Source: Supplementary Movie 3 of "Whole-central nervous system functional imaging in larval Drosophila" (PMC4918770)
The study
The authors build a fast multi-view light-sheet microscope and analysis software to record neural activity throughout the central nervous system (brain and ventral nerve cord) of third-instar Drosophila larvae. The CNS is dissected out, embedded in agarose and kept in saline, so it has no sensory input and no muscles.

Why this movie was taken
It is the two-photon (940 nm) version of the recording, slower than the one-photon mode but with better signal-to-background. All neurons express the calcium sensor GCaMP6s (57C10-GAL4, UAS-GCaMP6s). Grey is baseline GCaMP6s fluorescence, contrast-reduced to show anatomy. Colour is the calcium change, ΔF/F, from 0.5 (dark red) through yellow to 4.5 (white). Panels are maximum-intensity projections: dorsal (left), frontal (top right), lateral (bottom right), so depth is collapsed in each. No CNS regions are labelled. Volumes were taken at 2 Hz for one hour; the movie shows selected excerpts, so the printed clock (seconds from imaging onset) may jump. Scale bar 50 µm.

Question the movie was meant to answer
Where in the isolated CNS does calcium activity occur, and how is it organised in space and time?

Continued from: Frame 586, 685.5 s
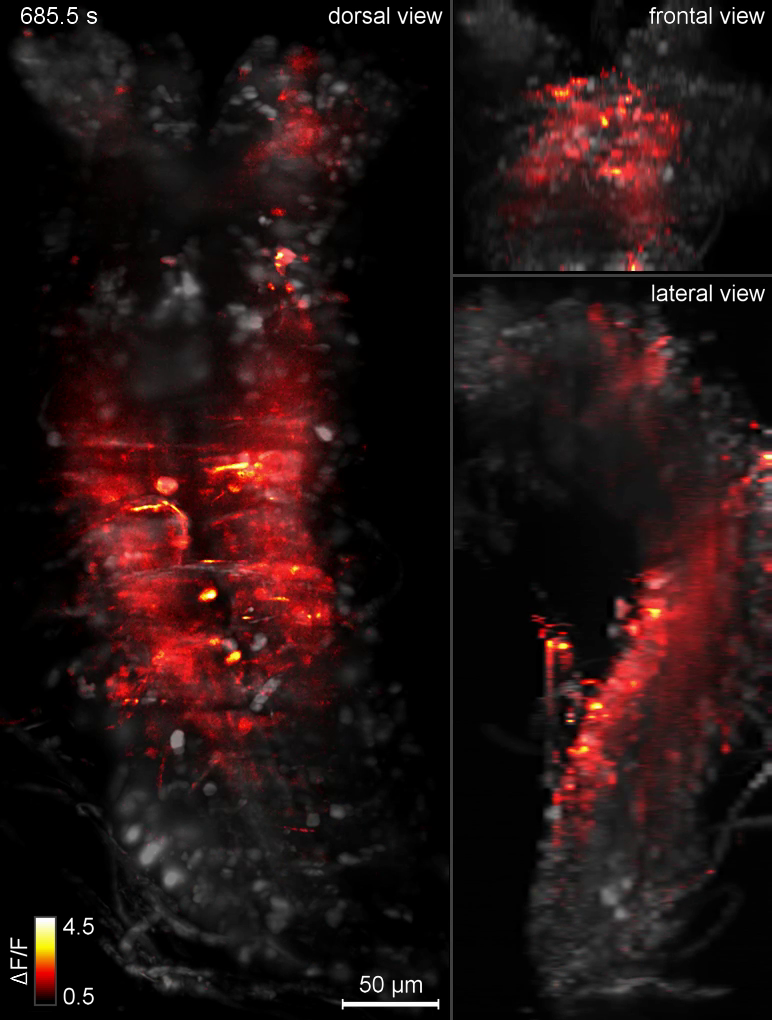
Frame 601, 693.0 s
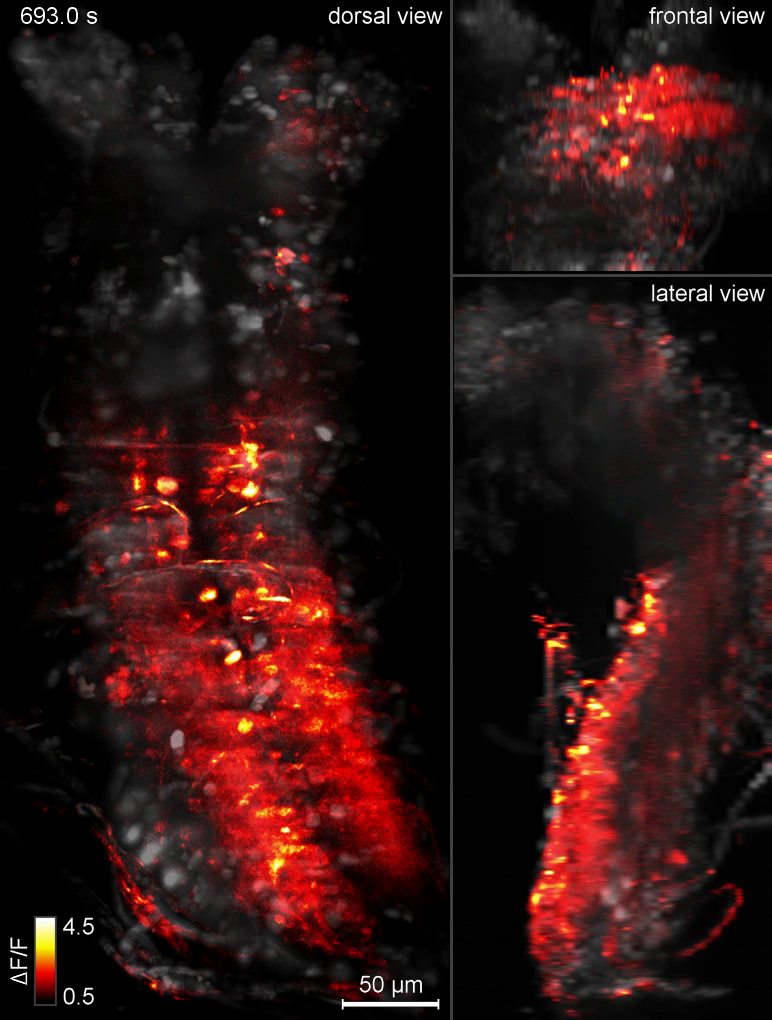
The sixth bout proves to be a front-to-back wave, but it advances in two phases. Until 690 s, activity lingers in the anterior and middle cord while posterior neuropil stays weak. By 691.5 s, it has surged toward the tip and the diffuse anterior signal has collapsed. This suggests a threshold handover: posterior circuits probably need enough excitation, or release from inhibition, before they are recruited together. In larvae, inhibitory premotor interneurons that follow the motor neurons are thought to limit and end motor bursts behind a wave (PMC4559423), which might help silence the anterior segments.

The side nearer the tip leads, while the other flares in the middle segments at 691.5 s and spreads backward by 693 s. The familiar left-right bias is therefore back. Nerve processes light up with the surge, probably as motor output, and anterior dorsal somata brighten as their surrounding neuropil fades. The active brain lobe dims meanwhile, again showing that strong posterior activity alone does not drive it.

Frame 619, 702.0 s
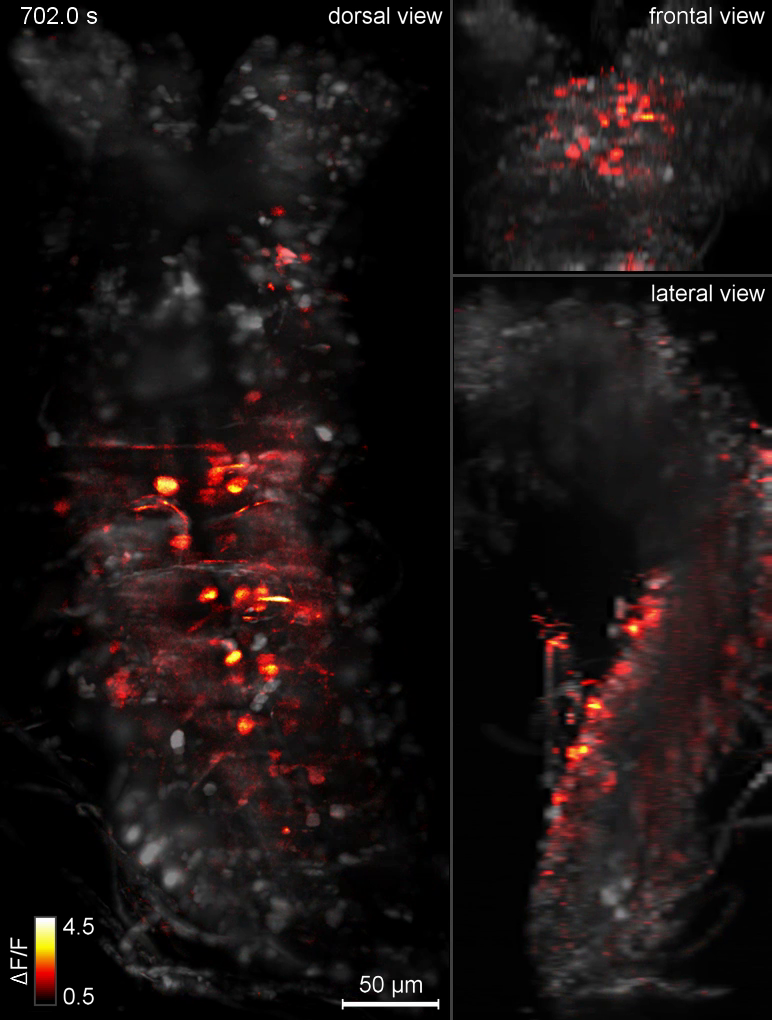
The sixth bout ends as several earlier ones did, with a re-excitation that fails to become a wave. By 694.5 s anterior neuropil is active again on both sides while the tip is already dimming. One segment-sized patch in the mid-cord flares on the dominant side, and the adjoining nerve root lights up, so this segment probably sends out a local motor burst. The patch holds until 696 s, then fades without recruiting the segments behind it. They had fired only seconds earlier, so residual inhibition or refractoriness may have blocked them. A similar patch outlasted its neighbours in the fourth bout, hinting at an unusually excitable segment.

Posterior neuropil and trailing nerves fall silent first, and the anterior and middle cord is only weakly active by 702 s. Dorsal somata outlast it, as slow clearance predicts, but a thin mid-cord neurite and some midline fibres also stay bright, so some cells may still be firing. The brain lobe fades, while the small cell group behind it stays active.

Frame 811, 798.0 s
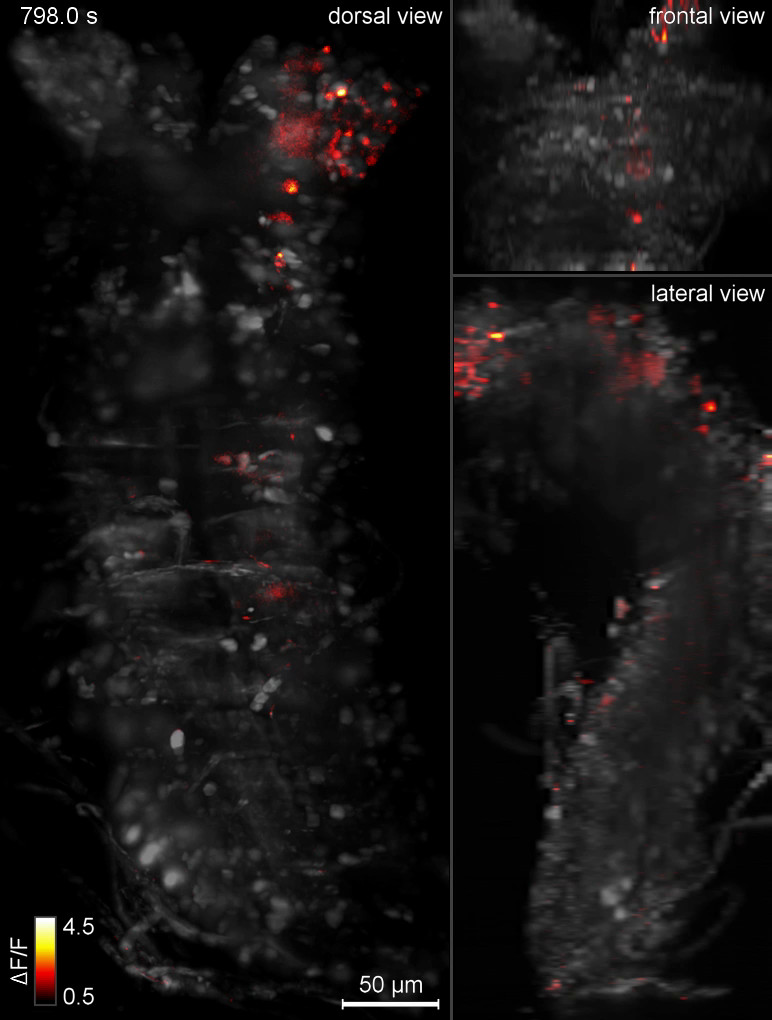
The cord rests, completes a seventh bout, and falls quiet again, but this time cells in one brain lobe stay active long after it. The neuropil is silent by 733.5 s. Anterior and middle neuropil switches on between 741 and 744 s, and by 747–748.5 s activity reaches the tip and trailing nerves, so this is another front-to-back bout. The tip's part is brief and weak, and is nearly over by 751.5 s, while anterior and middle segments stay active until about 757.5 s. The two sides are more even than usual, and the brain lobe rises just after the anterior cord.

By 766.5 s only cord somata remain raised, and most reach baseline by 781.5 s. Meanwhile, scattered cell bodies in the lobe and a few behind it do not dim; the active area in the lobe even grows slowly from 770 to 796 s. Slow clearance alone cannot explain this; they are probably still firing, though dissection injury could also hold calcium high.

At 798 s lobe neuropil brightens again while the cord shows only a weak mid-cord patch on the same side and a few fibres crossing the midline. This strengthens the case for descending drive, but also shows that lobe cell activity can persist without a cord bout.

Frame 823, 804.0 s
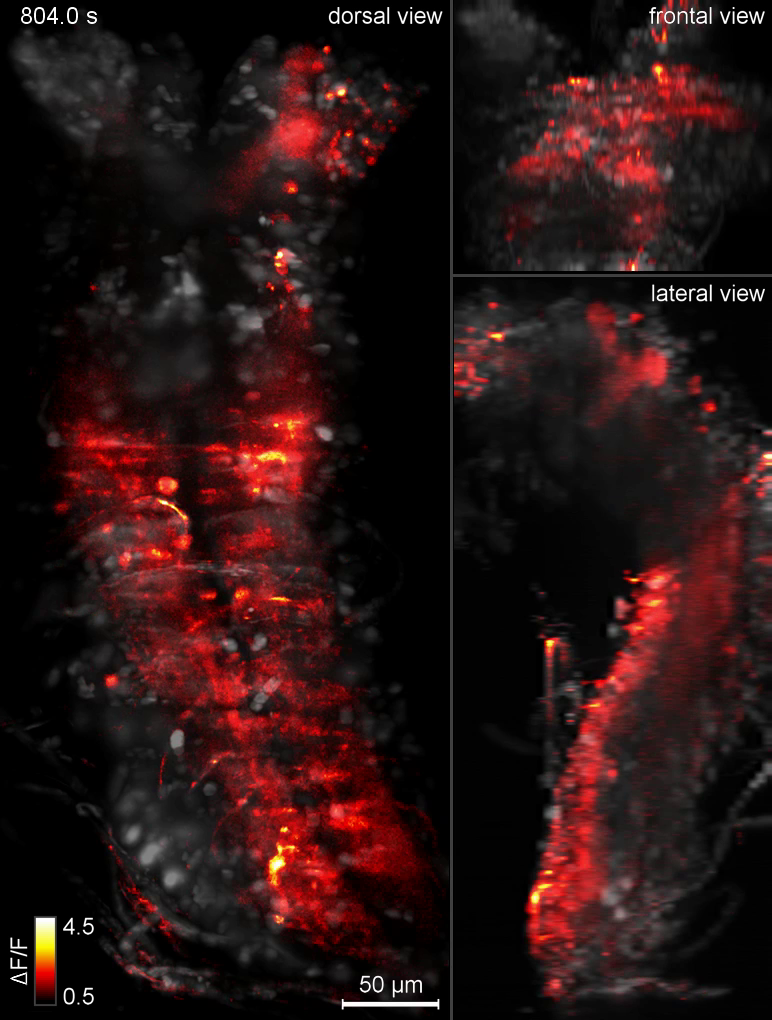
The cord launches an eighth bout from the front, and this time neuropil in one brain lobe is active before the cord is broadly recruited. The weak mid-cord patch and midline fibres at 798 s now look like the start of this bout. As the lobe brightens and its signal extends toward the midline, anterior and middle cord neuropil rises on both sides by 799.5 s. This order fits descending drive, though input shared by lobe and cord could also produce it.

From 801 to 802.5 s the side opposite the active lobe reaches further back, and the posterior cord stays silent. By 804 s the tip switches on abruptly, most strongly on the lobe's side, and trailing nerves light up, probably with motor output. Segments between the anterior cord and the tip are still weak, so activity has jumped to the tip rather than travelled through them, as in the fifth bout; the posterior cord may have its own trigger or receive long-range input. Anterior neuropil has not collapsed, so front and back are active together. The curved neurite and its neighbouring soma brighten by 801 s, followed by a midline pair of somata, while many posterior cell bodies still lag behind active neuropil.

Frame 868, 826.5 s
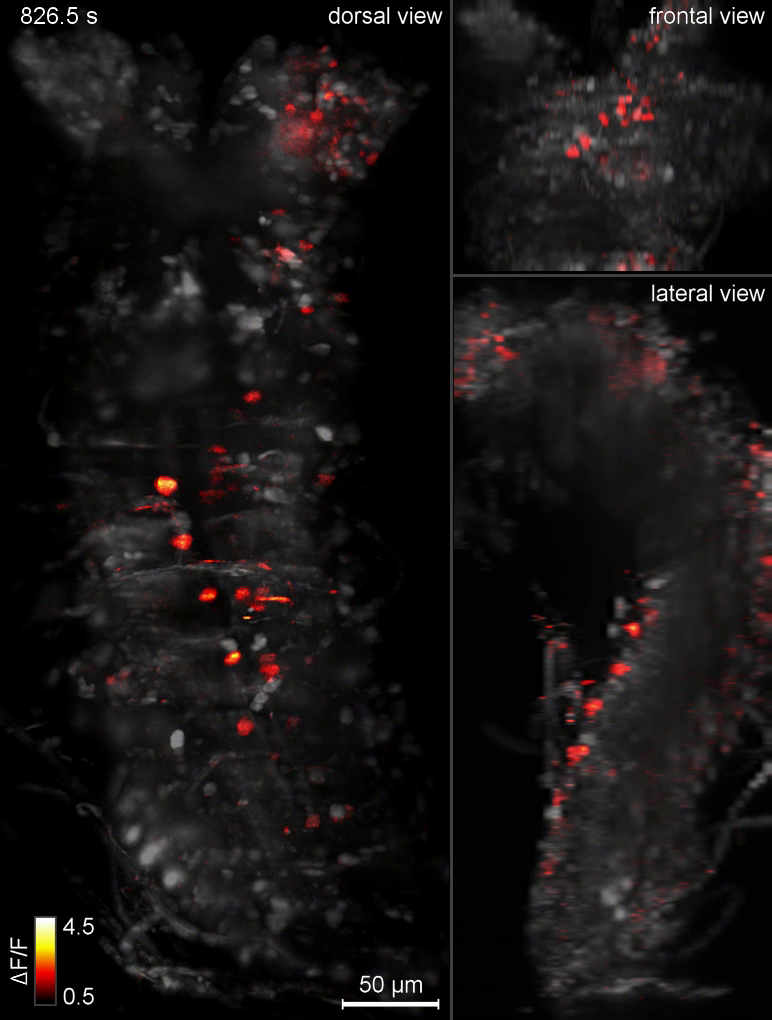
The eighth bout reaches its strongest output in a wave that runs from back to front. The tip, already active at 804 s, peaks at about 805.5–807 s; posterior segments follow at 808.5 s, the middle cord at 810 s, and anterior neuropil at about 810–813 s. Both sides show this order, though the dominant side flares far more, and lateral and trailing nerves light up, probably with a strong motor volley. In intact larvae, posterior-to-anterior waves drive forward crawling, and isolated cords are known to produce them too (PMC4637366). The anterior cord was already active throughout, so this is not a clean forward wave, but one bout evidently can start at the front and then reverse. The posterior burst probably served as its starting point.

The tip then dims first, the middle cord follows, and anterior neuropil persists until about 819 s before falling silent by 823.5 s, the order expected as such a wave passes forward.

Midline dorsal somata stand out as the neuropil fades, then dim in place. The curved neurite fades before its neighbouring somata, consistent with slow somatic clearance. Lobe neuropil brightens again at 813 s, soon after the wave reaches the anterior cord, then weakens but outlasts the cord's, and scattered lobe cells remain raised, as after the seventh bout.

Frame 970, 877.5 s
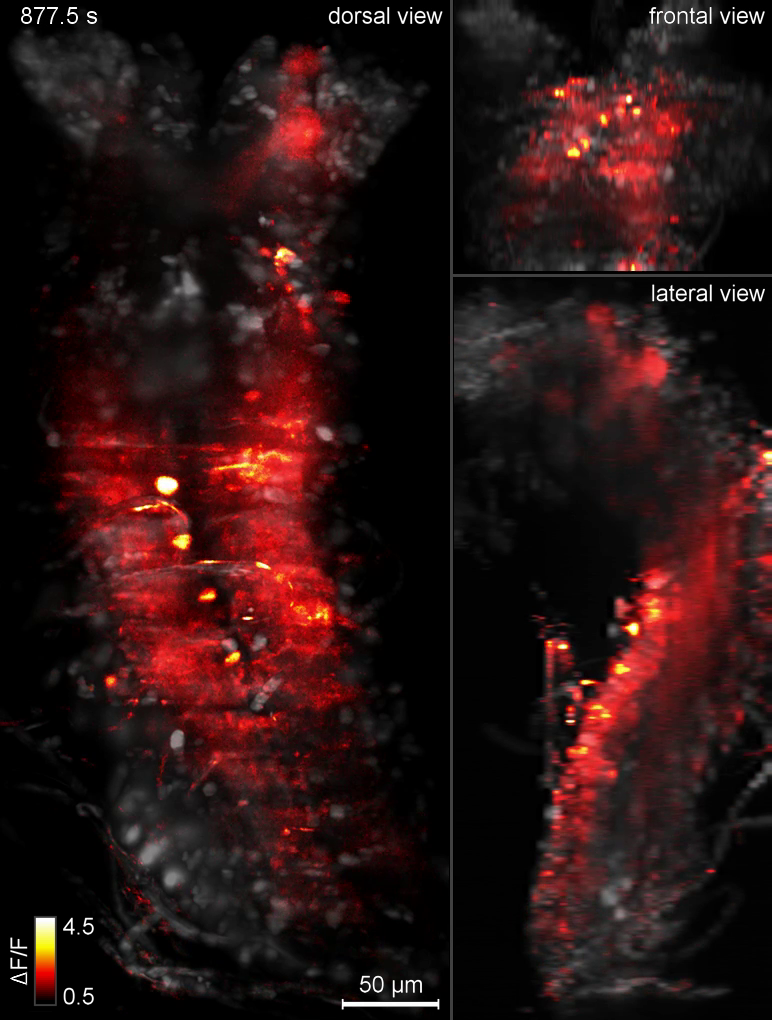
After resting for roughly 40 s, the cord launches a ninth bout from the front, this time without the brain lobe leading. Dorsal somata dim in place and are near baseline by 843 s. The scattered lobe cells also fade almost completely by 852 s, so their earlier persistence probably reflected prolonged firing rather than lasting injury.

At 861 s a few midline-crossing fibres and short mid-cord neurites brighten while neuropil in both cord and lobe is silent, again suggesting an early role in starting the bout. By 868.5 s anterior and middle neuropil is active on both sides, reaching further back opposite the lobe, which is still faint. Between 871.5 and 874.5 s the posterior tip gives a brief burst, strongest on the lobe's side, while the segments just ahead of it stay weak, so it was probably triggered separately rather than by an arriving wave. By 877.5 s that burst has faded to a weak remnant, and the lobe has become strong. Lobe neuropil activity therefore cannot be a required trigger; it may follow ascending input or amplify the bout.

The lateral view shows dorsal neuropil recruited first and a deeper longitudinal band later, probably as more interneurons join. Anterior activity has not collapsed, so segments overlap broadly.

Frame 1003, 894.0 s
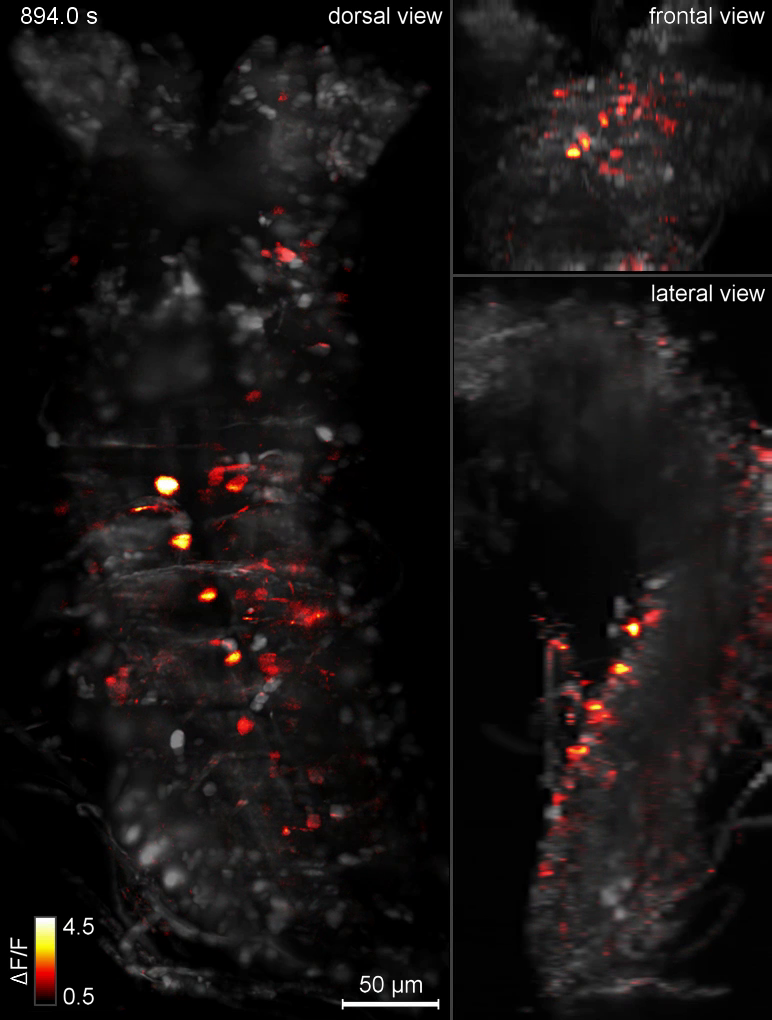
The ninth bout completes a full front-to-back wave only now, then ends in another stalled re-excitation. Activity lingers in the anterior and middle cord at 880.5 s, flares in the middle segments on the dominant side at 882 s, and by 883.5 s has surged to the tip. Trailing nerves light up, probably with motor output, while anterior neuropil dims sharply. Unlike the isolated tip burst near 873 s, this surge fills the posterior segments in order, so the two-phase handover holds here too.

By 886.5 s anterior neuropil rebounds on both sides as the tip fades, but no second surge follows. A segment-sized mid-cord patch on the dominant side stays strong toward its nerve root until 888 s. It lies where a patch outlasted its neighbours in the fourth and sixth bouts, which suggests the same locally excitable segment or cell arbor.

The lobe dims before the surge, so it probably does not drive that phase. By 894 s most neuropil is silent; dorsal somata, including weaker posterior ones, outlast it. Unlike after the seventh and eighth bouts, few lobe cells stay raised, so prolonged lobe firing is optional.

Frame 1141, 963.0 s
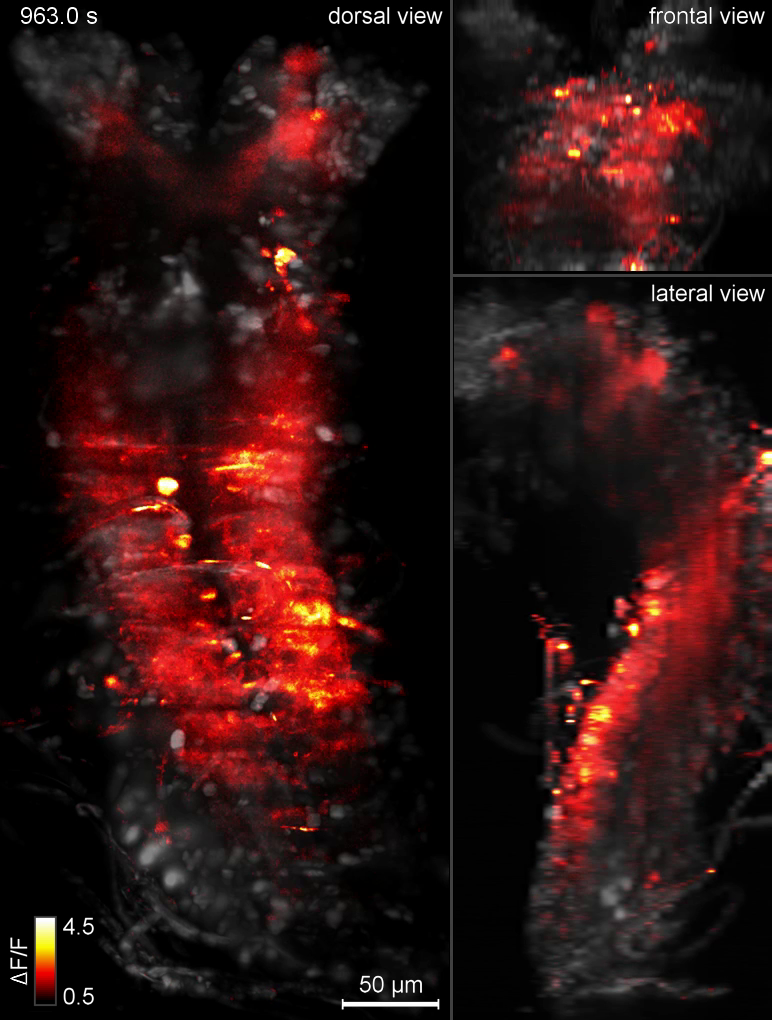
After a rest of about a minute, longer than earlier ones, the cord starts a tenth bout, and a few identifiable neurites become active before the bulk of the network. Dorsal somata fade in place and are near baseline by 928.5 s, with no neuropil activity to sustain them. From about 945 s, some 9 s before the neuropil, one midline-crossing fibre lights up along its arc into the dominant side, with a short neurite near the midline and, by 951 s, a small cell group behind the lobe. Such fibres have now led several bouts, so they probably belong to an early-recruited pathway, though a causal role is untested.

At 954 s both brain lobes and their connecting tract are clearly active while the cord shows only weak anterior signal; broad cord neuropil follows at 955.5 s. As in the eighth bout, this order fits descending drive, though shared input would look the same.

By 963 s anterior and middle neuropil is active on both sides while the tip stays quiet, which fits a front-to-back wave in progress. The dominant side is already strongest in mid-cord, and a nerve root there is lit, probably by motor output.

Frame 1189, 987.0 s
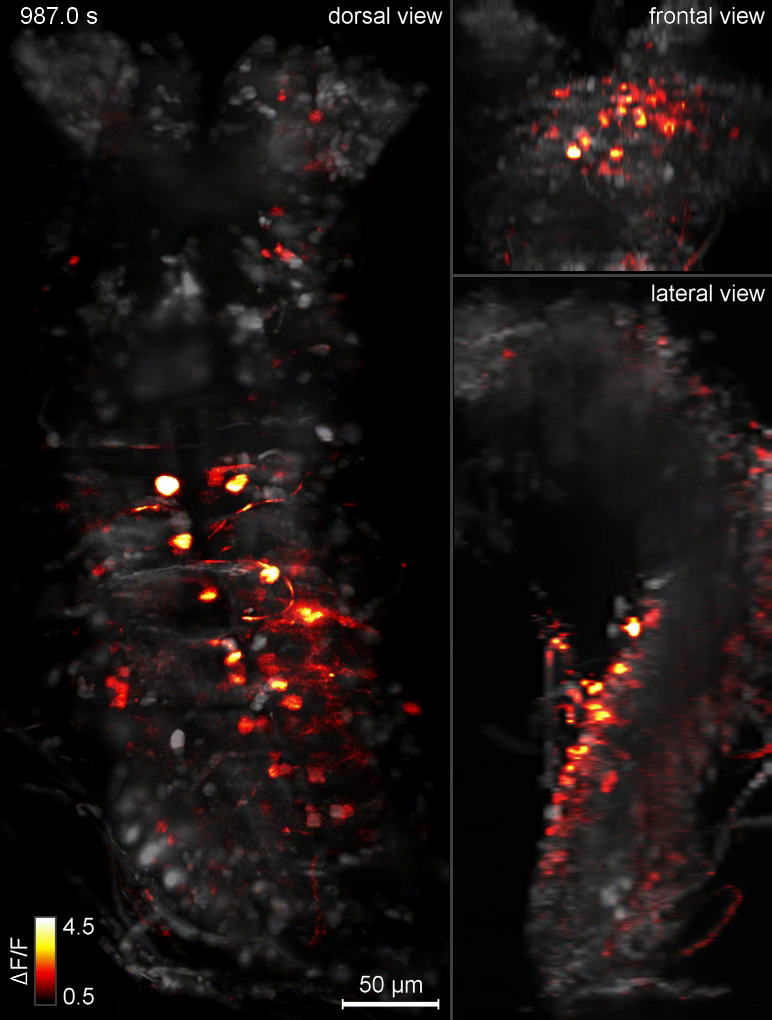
The tenth bout contains two full front-to-back waves, each with the two-phase handover. Until 967.5 s activity builds in mid-cord while the tip stays quiet; at 969 s the dominant side flares in the middle segments, and by 970.5 s the surge has reached the tip as diffuse anterior signal starts to fade.

By 973.5–975 s the tip has dimmed, and several mid-cord segments on the dominant side flare again. This activity then travels backward, and tip and trailing nerves peak a second time at 976.5–978 s, about 7.5 s after the first, while the front fades. The anterior cord never fell silent between the waves and shows no separate rise before the second, so lasting anterior activity, or the mid-cord itself, probably launched it. Anterior neuropil stirs weakly at 979.5 s, but nothing follows. One segment-sized patch and its nerve root outlast the rest, still lit at 987 s.

Dorsal somata brighten in the surges' wake and persist over nearly silent neuropil. One cell on the dominant side, beside the early midline fibre, stands out only after that fibre was active; it may be the fibre's source, its soma lagging. Lobe neuropil fades with the bout, leaving a few weakly raised cells.

